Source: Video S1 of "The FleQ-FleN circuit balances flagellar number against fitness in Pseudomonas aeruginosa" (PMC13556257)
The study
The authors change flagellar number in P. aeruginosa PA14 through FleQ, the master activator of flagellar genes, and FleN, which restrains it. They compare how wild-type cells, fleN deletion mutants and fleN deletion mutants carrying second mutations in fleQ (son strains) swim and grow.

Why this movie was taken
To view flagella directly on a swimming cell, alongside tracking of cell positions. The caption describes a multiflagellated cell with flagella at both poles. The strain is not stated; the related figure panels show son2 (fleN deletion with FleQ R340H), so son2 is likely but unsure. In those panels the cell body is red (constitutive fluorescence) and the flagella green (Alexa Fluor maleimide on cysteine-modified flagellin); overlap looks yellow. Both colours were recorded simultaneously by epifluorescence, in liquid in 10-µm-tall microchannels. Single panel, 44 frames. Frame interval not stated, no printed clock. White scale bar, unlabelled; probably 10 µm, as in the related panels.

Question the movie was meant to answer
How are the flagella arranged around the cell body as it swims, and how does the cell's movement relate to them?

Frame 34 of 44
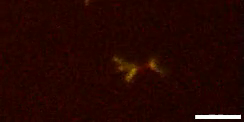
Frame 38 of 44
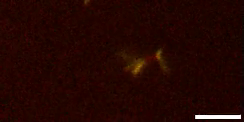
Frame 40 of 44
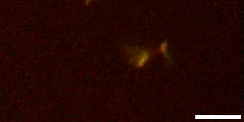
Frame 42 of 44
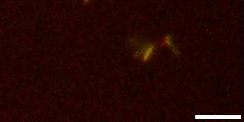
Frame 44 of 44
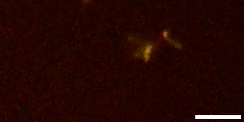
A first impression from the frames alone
Late swimming may be a push-push state: sideways travel with no visible body roll. Seen: after the front flagellum opens, the thick rear arm keeps nearly one direction through moving frames 38-42. In earlier swimming (4-13) the rear arms kept changing side. The cell still covers about 1 µm per frame (10 µm bar assumed), but about 40° off its body axis. The rear arm points back and to one side; the front arm points forward and to the same side. Known: if both polar tufts push outward, their motors turn in opposite senses about a shared axis, so body-roll torques and axial thrusts tend to cancel. With one end pushing and the other pulling, both torques add. Inference: the cell changes from a rolling push-pull state to a push-push state, where lateral thrusts add and carry it sideways. The notes describe the oblique path and weak roll but do not link both to one change of front motor direction.

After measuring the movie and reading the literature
Freed front flagellum, then slanted travel without visible rolling
In one cell, once, after a flagellum at the front came loose, this two-ended bacterium moved for about 0.3 s at a slant to its own body with its rear flagella holding one pose, but the movie cannot show which way the motors turned or why.

What cannot be tested comes first: rotation sense, true roll rate and distance from the wall are not readable at 20 frames per second, and no control movie has them. The claim rests on one bout of six steps in one cell.

The observation holds. Video S1 shows a ΔfleN cell with flagella at both poles. Early on it swims right at about 20 µm/s while its open rear fan flips sides roughly every third frame, as rolling would give. When the open fan held still earlier, the cell had nearly stopped. At frames 33-36 a front filament opens. In frames 36-42 the cell moves at about 17 µm/s with the fan's pose nearly fixed: similarity 0.96, against 0.57 early. Travel is at 55 degrees and the body at 28, a slant of 27 degrees (18-37); other estimates of the body axis give up to 40. The value of 0.96 is not unique: frames 25-32 match it, but there the bundle is collimated and roll would be invisible.

The cause is open. Net travel lies within about five degrees of the thick rear arm, suggesting that a rear bundle locked off-axis pushes the cell sideways once rolling stops. But this reading was tested and weakened: the green-weighted direction of the whole rear fan is 22 degrees, near the body axis and about 33 degrees from travel; step-by-step alignment is 4 of 6, no better than 3 of 7 or 7 of 12 elsewhere; and it fails in the last step. That leaves room for a side force from the front filament, which swings during the bout. Against a balanced push-push state, the forward component is still about 15 µm/s (inference), and the rear tuft is two to three times brighter. Drag from the released filament or a wall of the 10 µm channel would also slow rolling.

The source legend already says that unbundling of a right-pole flagellum changes the trajectory, and the text links bipolar flagella to meandering. I found no mention of lost roll or slant in the passages read. Supplemental Fig 3 shows only still cells; Fig 4 was unavailable. The general idea is in print: bipolar Helicobacter suis with both bundles extended can lack body rotation, travel across its bundles and swim slowly, and opposed bundles were proposed and modelled. What is left is a single, nicely visible case in another species, with mechanism untested. High-speed filming with height, comparing wrapped, extended and sheared front filaments, would decide.

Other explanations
1) Push-push with partly cancelling torques and added lateral thrust (first reader), about 30%.
For: filaments extended at both poles; fixed pose while moving; the whole-fan direction leaves a sideways force unexplained; the front arm swings rather than lying fixed; Helicobacter suis sometimes shows no body rotation with both bundles extended.
Against: axial thrust is not cancelled; the forward part is still about 15 µm/s of 17.3, against about 20 before (inference). Green signal front/rear is about 4,000-6,000 against 12,000-14,000, so balanced torque is unlikely. Motor sense unseen.

2) Wall contact (10 µm channel) or a passive, dragged front filament suppresses roll, about 20%.
For: arms stay in one plane; two pauses bracket the bout. Against: speed stays at about 85%. Height unmeasured.

3) Roll continues but is hidden by sampling, about 10%.
For: the early apparent 7 Hz may already be aliased; exposure not stated. Against: late arm width is 6-8.5 px, less than the smeared frames 2, 3 and 12 (9.5-11.5) but more than most of the pause (5-7). Not decisive.

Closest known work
Nearest: PMC6158295 (opened), bipolar Helicobacter suis. Same: wrapped/extended cells run straight or helically with a rotating body; extended/extended cells reorient, travel parallel or perpendicular to the bundles, are slower and sometimes show no body rotation; opposed bundles are proposed and modelled. Left as new: only the case itself, one fluorescent P. aeruginosa ΔfleN cell in which one front filament is released and slanted travel with a fixed fan follows.

PMC7332011 (opened): Campylobacter jejuni wraps the leading filament so both motors thrust together; in broth 55% have both filaments out and swim at comparable speed. One filament per pole.

PMC6356978 (opened in part): model in which two flagella placed far apart reduce body rotation; not opposed poles.

PMC5711944 (not opened; abstract only): Pseudomonas putida push, pull and wrapped modes with one polar tuft.

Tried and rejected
My first reading, that the cell simply travels along its main rear bundle, was weakened by a check: the whole-fan direction is 22 deg, per-step alignment (4 of 6) is no better than elsewhere (3 of 7, 7 of 12), and it fails in the last step. Whole-swimmer centroid dropped the front tuft in some frames, so front/rear tracking was used. Rigid registration cannot measure roll. The excess-red axis was unreliable in 36-37 and many early frames, so hand landmarks with picking error were added. Arm sharpness as a roll test was indecisive. Video S2 has no readable body axis. Fig 4 could not be opened.

